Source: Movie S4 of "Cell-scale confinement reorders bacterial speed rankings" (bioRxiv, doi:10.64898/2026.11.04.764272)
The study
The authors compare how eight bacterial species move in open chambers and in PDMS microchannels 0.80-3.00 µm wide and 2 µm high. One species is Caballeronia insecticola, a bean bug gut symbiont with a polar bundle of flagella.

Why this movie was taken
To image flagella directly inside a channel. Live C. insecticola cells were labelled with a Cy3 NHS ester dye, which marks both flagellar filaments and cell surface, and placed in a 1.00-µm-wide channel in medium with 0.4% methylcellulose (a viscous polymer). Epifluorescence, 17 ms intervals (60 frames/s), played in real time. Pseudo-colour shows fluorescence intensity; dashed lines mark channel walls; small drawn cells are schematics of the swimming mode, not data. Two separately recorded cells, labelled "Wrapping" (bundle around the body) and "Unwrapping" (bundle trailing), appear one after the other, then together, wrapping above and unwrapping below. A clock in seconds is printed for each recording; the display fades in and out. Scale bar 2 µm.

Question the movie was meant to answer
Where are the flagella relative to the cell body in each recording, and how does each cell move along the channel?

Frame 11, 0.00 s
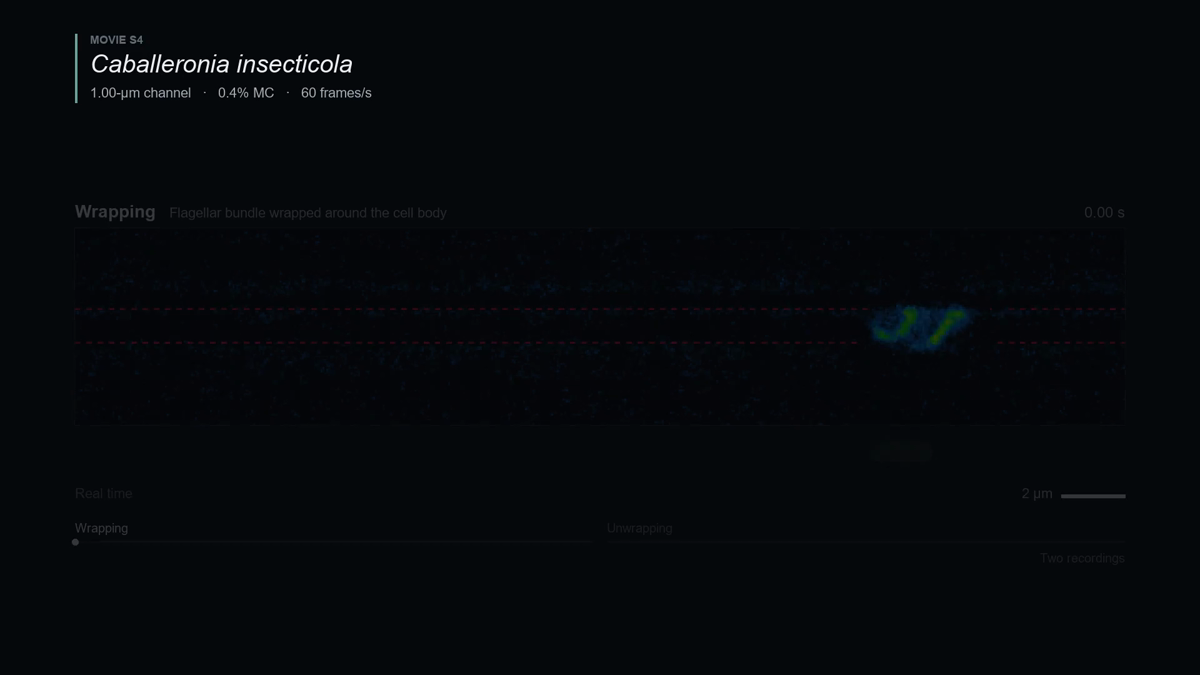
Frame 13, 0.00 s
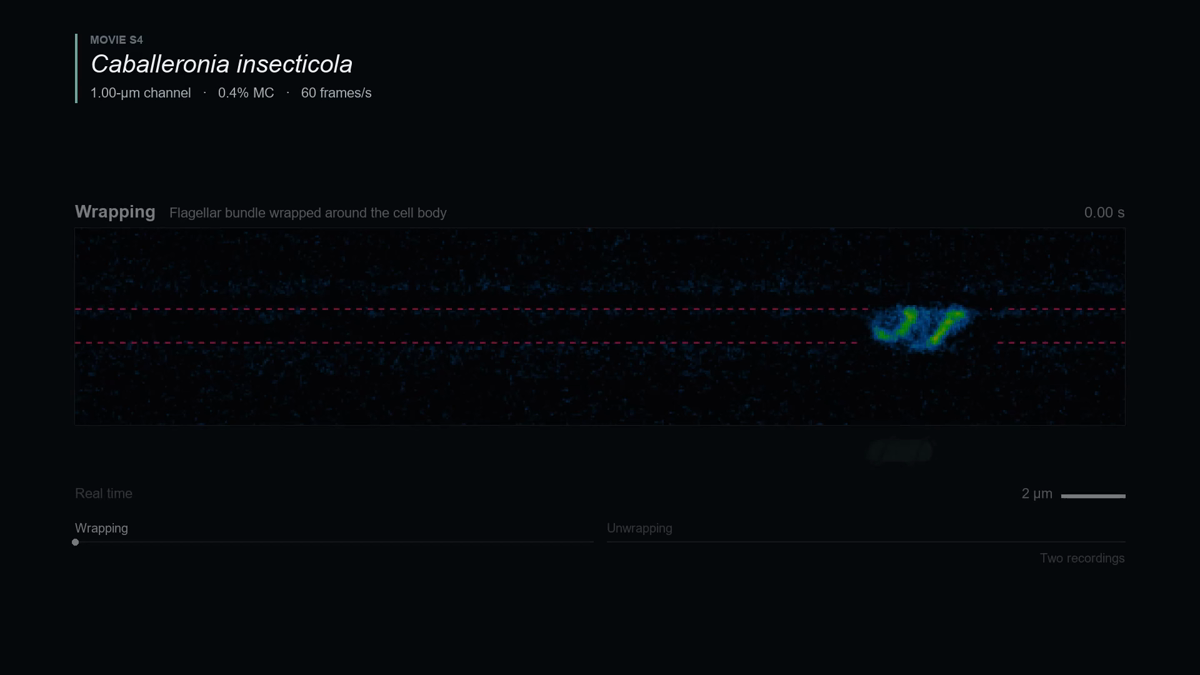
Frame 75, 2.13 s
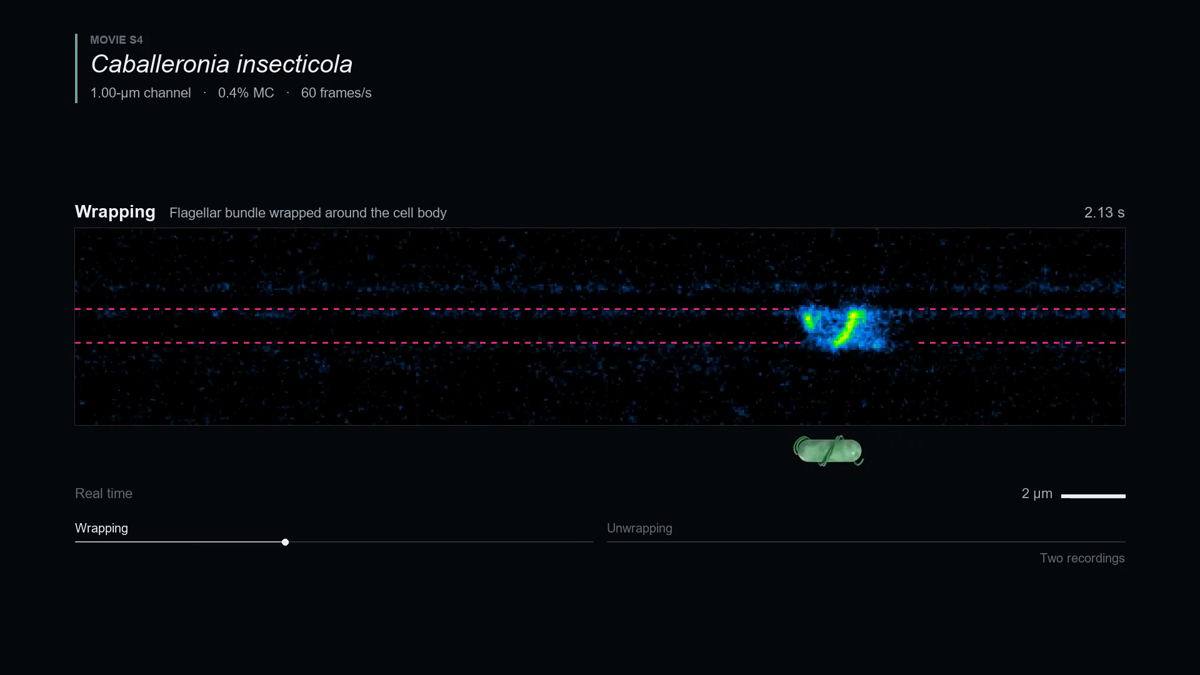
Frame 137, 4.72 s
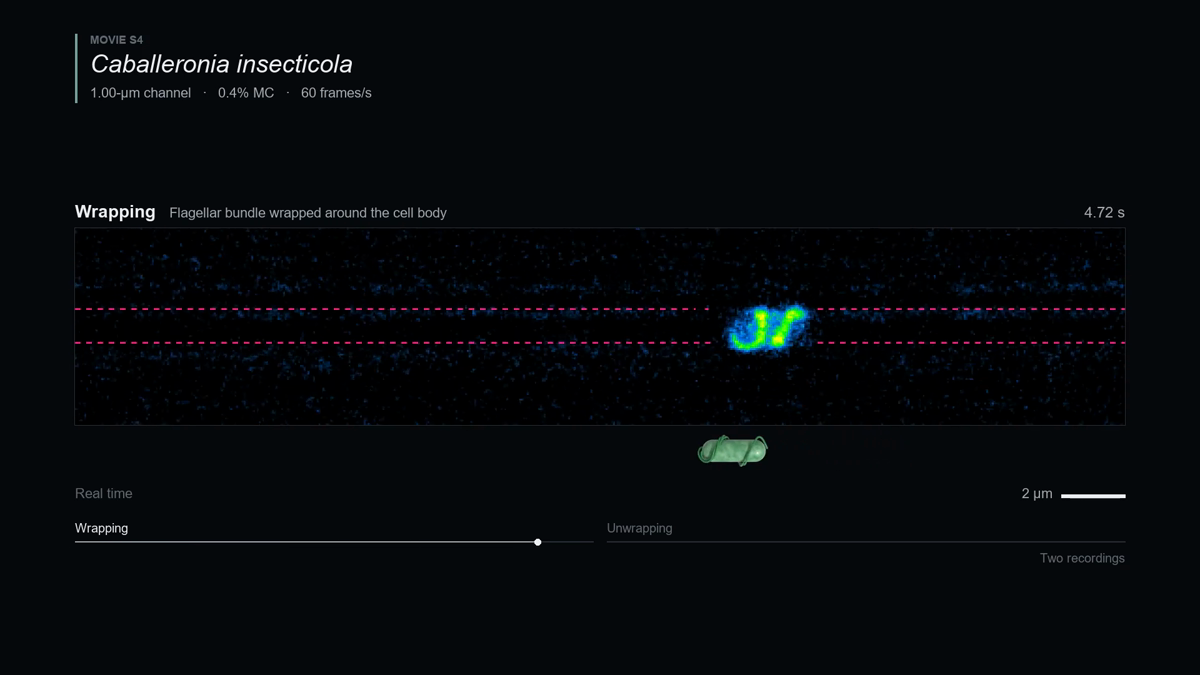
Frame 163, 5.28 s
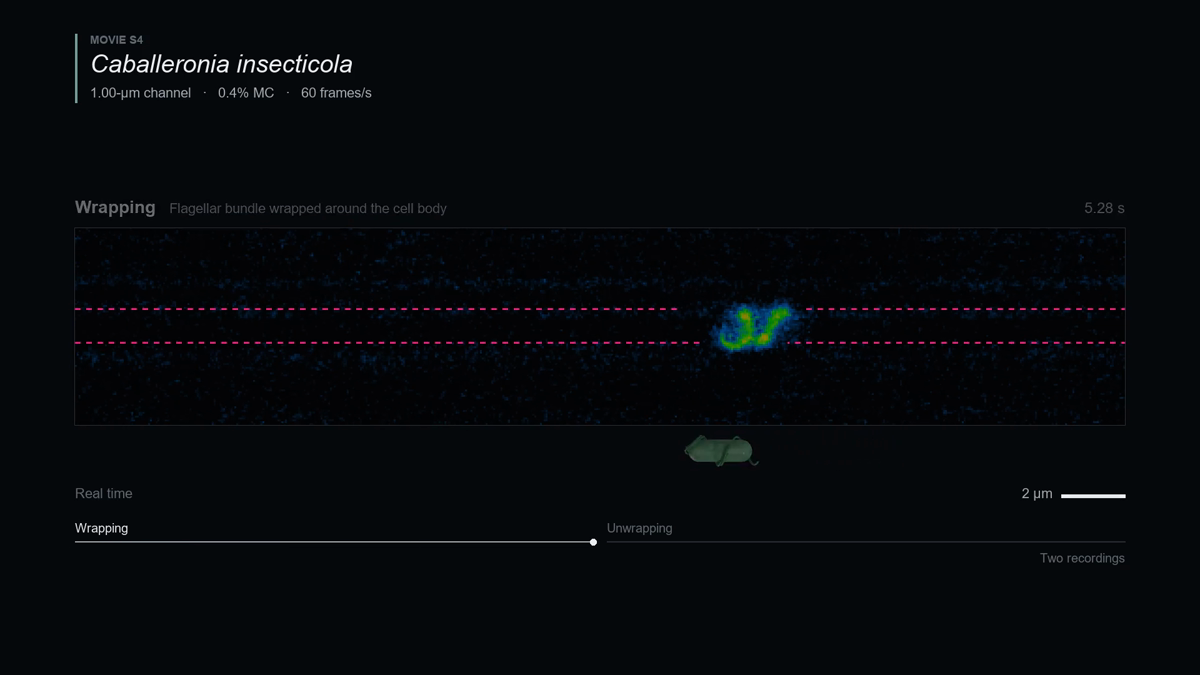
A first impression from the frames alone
The wrapped coil changes spacing: wide around 3.6 s, tighter after about 4.2 s. Seen: the two turns are not always 1.2 µm apart, as my notes assumed. Rough estimates from the contact sheets, using the 1-µm wall spacing as a ruler, give about 1.2-1.4 µm near the start, about 1.4-1.5 µm at 3.55-3.60 s in the slow stretch, and about 0.9-1.0 µm at 4.18, 4.77 and 5.28 s. In the late views the two turns are also less parallel, and the labelled cell looks shorter (about 2.6-2.8 µm against about 3.3 µm at 3.6 s). Inference: the coil may stretch and compact under load, or be gathered toward the leading pole, or the cell may pitch up or down in the 2-µm-high channel and be foreshortened. A variable pitch would change every slip estimate: 0.5 µm gained per turn is about half a 1.2-µm pitch but closer to 55% of a 0.9-µm pitch.

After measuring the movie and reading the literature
Wrapped coil's apparent spacing changes within each turn
In one bacterium screwing along a narrow channel, the visible gap between two turns of its wrapped flagella opened from about 0.8 to 1.4 µm in 7 of 8 turns, so most of the 'wide, then tight' change reported over five seconds came from comparing different moments of the turn; a small late narrowing remains undecided.

Against a firm conclusion: this is one cell and eight turns, only two of them late; one turn of eight behaves differently; and no depth information exists, so the cause cannot be tested here.

Caballeronia insecticola can swim with its polar flagella wrapped round its body. In Movie S4 the near side of the bundle appears as one or two slanted bright strokes. The first reader found them wider at 3.6 s and tight after 4.2 s, and suggested compaction under load, gathering toward the leading pole, or pitching.

The single values are right in direction: 1.36-1.38 µm near the start, 1.64-1.73 µm at 3.55-3.60 s, and 0.73-0.91 µm in the three late frames. But spacing also changes fast. In 7 of 8 turns it widens by more than 0.2 µm in the three frames after a second stroke appears, on average from 0.80 to 1.40 µm. The starts are not an artefact of how I picked them: outline yaw peaks within a frame of all eight. The late frames fall at the beginning of a turn, the widest ones six to seven frames in. Equally tight frames occur early. At matched offsets the last two turns differ from the other six by -0.05 and -0.08 µm in the two displays (p = 0.57, 0.43).

Some measurements go the other way. Offset in the turn predicts about half of the variance in a left-out turn (0.48, 0.51), but only over the first five frames. Fractional phase over all measured frames predicts little (0.01, 0.15), and leaves late frames 0.16-0.19 µm tighter. Values above 1.5 µm make up 20-23% of early and 0-4% of late measurements. The outline is about 8% shorter late (p = 0.05, the floor of that test). A modest late narrowing or pitch of the cell therefore stays possible.

The within-turn opening is seen; its cause is untested. A synthetic regular 1.2-µm helix reads 1.19 ± 0.01 µm at all phases and 1.05-1.50 µm with strong wobble, against 0.7-1.8 µm observed. A regular 1.6-µm coil with wobble and cut-off ends spans 0.94-2.06 µm. I favour an irregular coil on a wobbling body, weakly.

The preprint's wrapping text, Methods, Fig. 5 and Fig. S4 do not report spacing over time; nor do the passages I read of the group's earlier paper, PMC12820085. Movie S5 cannot test it. For this cell, a pitch or slip taken from one still depends on when in the turn it was taken.

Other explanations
1) Slow compaction of the coil late in the recording (10%). FOR: no wide values late, lower all-frame mean. AGAINST: offset-matched difference -0.05 to -0.08 µm, not significant.
2) Pitching in depth in the last two turns (20%). FOR: 8% shorter outline would need about 23 degrees. AGAINST: matched spacing fell only about 4-6%; outline includes blur and bundle end. A 25-degree tilt in simulation scaled spacing to 1.07 from 1.2 µm with SD 0.02, so constant tilt does not make the within-turn cycle.
3) For the within-turn cycle, wobble on a regular 1.2-µm helix (15%). FOR: yaw follows the turns, -13 to +17 degrees. AGAINST: simulated 12-20 degree wobble gave 1.05-1.50 µm; correcting for in-plane yaw left the spread at 0.30 µm.
4) Regular longer-pitch coil (1.6 µm) with wobble and partly visible ends (25%). FOR: simulation spanned 0.94-2.06 µm. AGAINST: minima of 0.7-0.9 µm not reached, and both strokes are long at the tight moments.
5) True elastic stretch and recoil each turn (10%): not excluded, untested.

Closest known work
Nearest: PMC12820085 (opened, passages and one section), same species and group: corkscrew-like wrapped flagella in 1-µm channels, and a change of helix pitch from 2 to 1 µm on wrapping, stated for related species. Differs: a single value per form in the passages read; nothing on spacing within a turn. PMC5711944 (opened by keyword): P. putida wrapped bundle, pitch 2.1 ± 0.3 µm by hand from still frames, rotation by kymograph. Differs: no variation with phase in the passages read. PMC4686982, PMC9765564, PMC9021275 seen only in searches. Left as new: an unexplained within-turn change of apparent spacing in one cell.

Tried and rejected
Failed scripts and a crop that missed the cell. My first phase fit left out turn 82 and chose starts by eye; repeated with all 8 turns, starts checked against yaw and left-out-turn prediction: weaker but same sign. Fractional yaw phase over all frames predicts poorly, partly because turns last 0.38-0.83 s. Blob segmentation merged close turns, so tilt is not used. Detector control on a uniform helix: 1.19 ± 0.01 µm for a true 1.2. Simulated long-pitch and ramped coils were not fitted. The second display resamples the same recording and is not an independent cell.

